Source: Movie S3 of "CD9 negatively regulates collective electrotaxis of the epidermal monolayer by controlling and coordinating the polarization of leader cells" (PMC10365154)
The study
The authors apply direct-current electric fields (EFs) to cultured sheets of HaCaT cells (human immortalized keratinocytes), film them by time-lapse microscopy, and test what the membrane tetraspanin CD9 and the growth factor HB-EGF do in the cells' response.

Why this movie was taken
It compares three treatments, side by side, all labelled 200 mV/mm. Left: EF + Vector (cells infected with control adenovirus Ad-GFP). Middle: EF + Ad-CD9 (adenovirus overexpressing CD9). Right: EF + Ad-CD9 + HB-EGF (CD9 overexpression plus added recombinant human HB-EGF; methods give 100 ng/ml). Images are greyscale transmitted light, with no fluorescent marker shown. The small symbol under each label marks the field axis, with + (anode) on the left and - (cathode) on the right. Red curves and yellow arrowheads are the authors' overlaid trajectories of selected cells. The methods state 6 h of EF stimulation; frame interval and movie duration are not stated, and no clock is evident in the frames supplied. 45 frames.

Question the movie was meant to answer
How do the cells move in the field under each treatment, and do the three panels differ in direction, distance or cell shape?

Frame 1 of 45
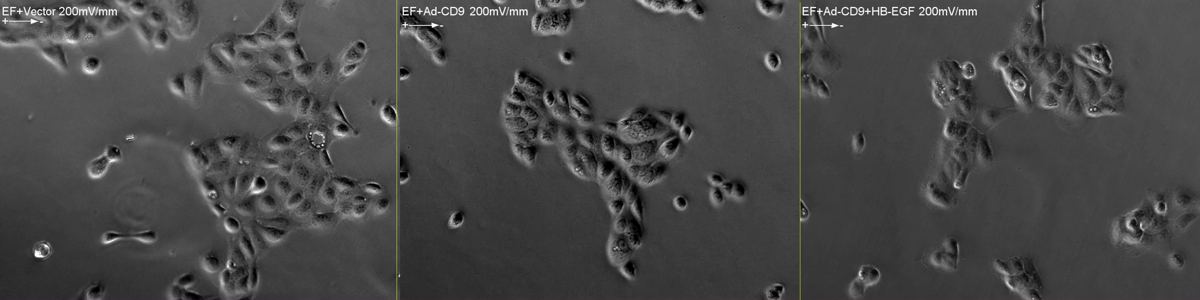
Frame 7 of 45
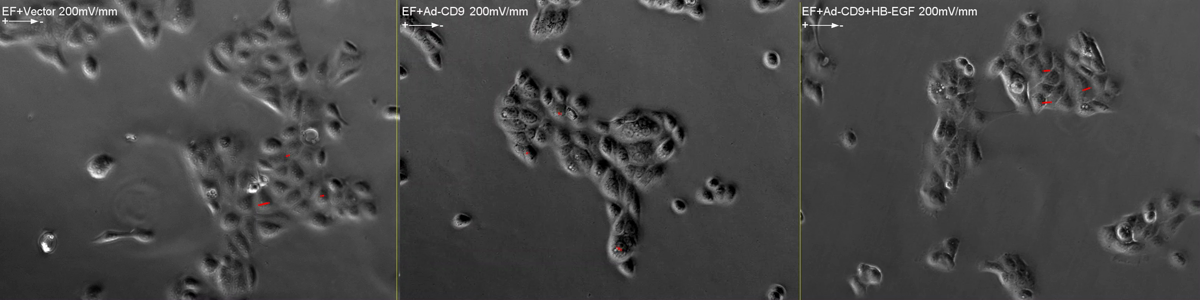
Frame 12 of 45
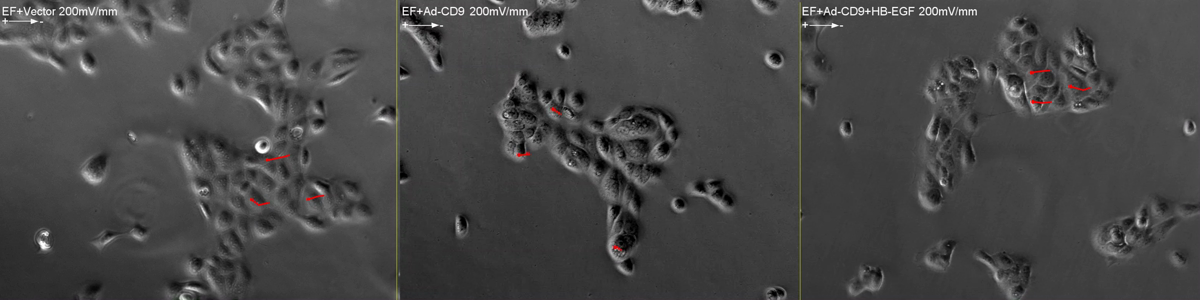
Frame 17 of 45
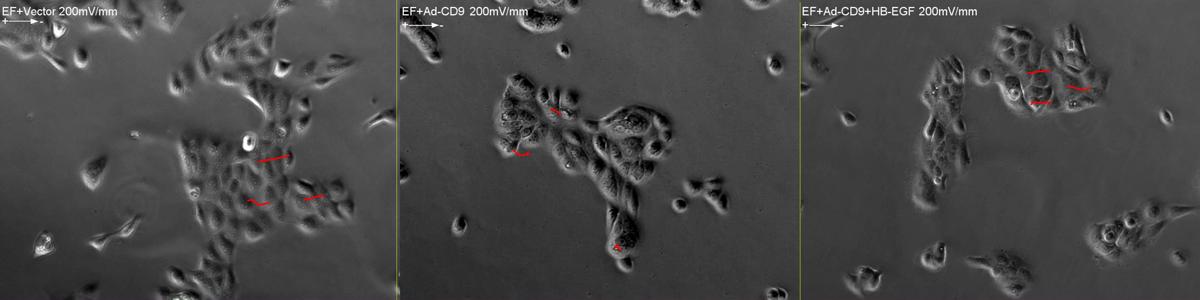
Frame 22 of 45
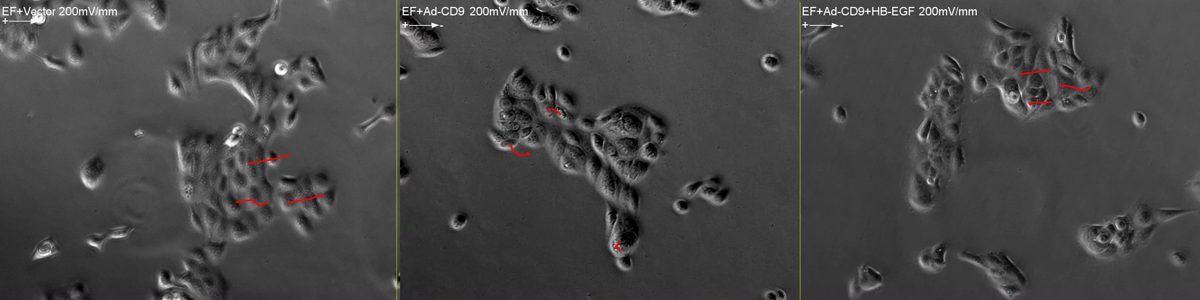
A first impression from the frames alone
Outlying cells behind an island move anodally more than outlying cells ahead of it. In the frames, control lone cells on the anode side of the sheet stay nearly in place, while a small cell entering from the cathode side moves steadily anodally from about frame 16. With HB-EGF, the fast lone cell starts cathodal to an island and travels toward it, while the lone cell ahead of the islands shifts only modestly. With CD9, the anode-side single cell is almost stationary and the small cathode-side cluster drifts slightly anodally. A uniform field alone should not make motility depend on which side of an island a cell lies. Inference: attraction toward the island, by diffusible ligand, matrix left behind or flow-skewed secretion, may add to galvanotaxis behind the island and oppose it ahead. The notes treated this variation as cell-to-cell noise or as an effect of cohesion.

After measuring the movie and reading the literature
Lone cells show no clear island-side rule
In an electric field, only 2 of 7 lone cells or small groups behind skin-cell islands clearly moved forward, against 4 of 9 ahead of them, so this movie gives no reliable sign that islands draw in the cells behind them, though a small effect cannot be ruled out.

Keratinocyte islands in an electric field move towards the anode, and some lone cells move too. The first reader proposed that a lone cell's motion depends on its side: cells behind (cathodal) hurry towards the island, cells ahead hold back, as if attracted.

The tests that would decide this, many fields, polarity reversal, a no-field lone-cell control, perfusion and receptor block, cannot be done with these movies. What can be done is to count all lone cells and small groups that could be followed in S3.

The quoted examples are real. One lone cell behind an HB-EGF island moves at -4.40 px per frame and one behind the vector island at -1.37, while two vector cells ahead barely move. Still objects argue against drift.

The rule does not hold across the rest. Only 2 of 7 objects behind move anodally faster than 0.5 px per frame, against 4 of 9 ahead, or 3 of 8 without one uncertain track. A second HB-EGF cell behind an island stays put for 45 frames, while one ahead moves at -1.06. Medians are -0.28 ahead and -0.07 behind.

Some measurements lean the other way. The panel-stratified mean favours the claim (p 0.134; 0.085 without the uncertain cell, by hand). It falls to -0.05 without the single fast cell. In S4 one cell ahead and one behind drift in the claimed directions, but in different panels. A planted shift of -1.5 was detected; smaller effects could be missed.

The fast cell was on the whole quicker further away, but it sped up slightly during its last approach, so its path neither shows nor excludes attraction. It was in a 100 ng/ml HB-EGF bath, which should mask a gradient of that ligand (inference). The vector cell pulled away from a partner that stayed at the image edge. In S2 one lone cell behind an island hardly moved until the other island arrived.

Figures 4, 5 and 6 plot monolayer motion only; the supplement's trajectory images were not seen. The nearest paper opened, PMC7753989, reports that HaCaT sheets respond better than isolated cells. No paper found describes the proposed asymmetry.

What is seen is wide variation among 16 objects on both sides of islands. Its cause is untested. The most likely reading is ordinary cell-to-cell variation with chosen examples and edge-of-frame selection; a small side bias remains possible.

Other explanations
No mechanism below was tested directly.

1. Attraction to the island by diffusible ligand (about 6%).
For: the paper proposes HB-EGF paracrine action; the S4 ahead cell drifts towards its island (+0.36), although HB-EGF is neutralised there. The fast cell picks up from about -3.0 to -4.2 in its last approach.
Against: overall the fast cell is quicker further out, -5 to -6 at a gap of 75-55 px and -3 to -4 below about 46 px (rho -0.66, one cell, autocorrelated; the nearest object may change along the path). It is in a 100 ng/ml HB-EGF bath, which should mask a ligand gradient (inference). 5 of 7 behind objects do not clearly move anodally.

2. Matrix or tracks left by the moving island (about 5%).
For: would act only behind.
Against: the fast cell enters from the frame edge over ground the visible island was not seen to cross; the S2 cell behind an island hardly moves.

3. Flow- or field-skewed secretion (about 4%).
For: would give a side effect.
Against: same still cells; no perfusion or reversal.

4. Tether or division in the vector behind cell (possible for that one cell only).
For: stretched bridge, frames 17-33. Against: cannot explain the HB-EGF cell.

5. Drift or overlay artefact (about 1%).
Against: still objects in each S3 panel.

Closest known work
- PMC7753989 (opened, keyword passages), nearest: an earlier HaCaT sheet paper on the same ADAM17/HB-EGF axis. Sheets respond better than isolated cells (directedness 10.44-fold, trajectory speed 2.86-fold, as worded there). Same: weak lone-cell response. Differs: no comparison by side of an island in the passages read.
- PMC12044391 (opened, passages): field changes contact behaviour between corneal epithelial cells. Differs: contacts, not distance attraction.
- PMC10349865 (opened, passages): tracks of individual keratinocytes and clusters. Differs: cathodal; no island-side comparison.
- PMC10925272 (opened, passages): leading and trailing edges of one MDCK tissue move differently from its bulk. Differs: edges of a sheet, not detached cells.
- PMC11763975, PMC7163358: abstracts only, not opened.
What is left as new: nothing established. The side-of-island idea itself was not found in the searches.

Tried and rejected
- Automatic segmentation gave no lone-cell tracks in S2 or S4 and only a static speck in S1; absence there means little.
- Template tracks for the S2 top round cell (min NCC 0.32), S2 single cell after contact (0.40) and vector bottom cell (0.54) are unreliable; the S4 anti-HB-EGF cell is 0.64.
- The first pooled test put a CD9 edge cell on the wrong side and left one cell out; it gave p 0.123 for all, 0.409 without the fast cell and 0.077 without the bottom cell. Corrected in a check.
- The piece detaching from the vector island (-2.03) was excluded because it had been part of the island; including it behind would favour the claim.
- The vector top-left cell (-1.30) has an ambiguous side and was tried both ways (p 0.151 ahead, 0.117 behind).
- Side labels were assigned by eye and track lengths differ (about 20 to 45 frames).

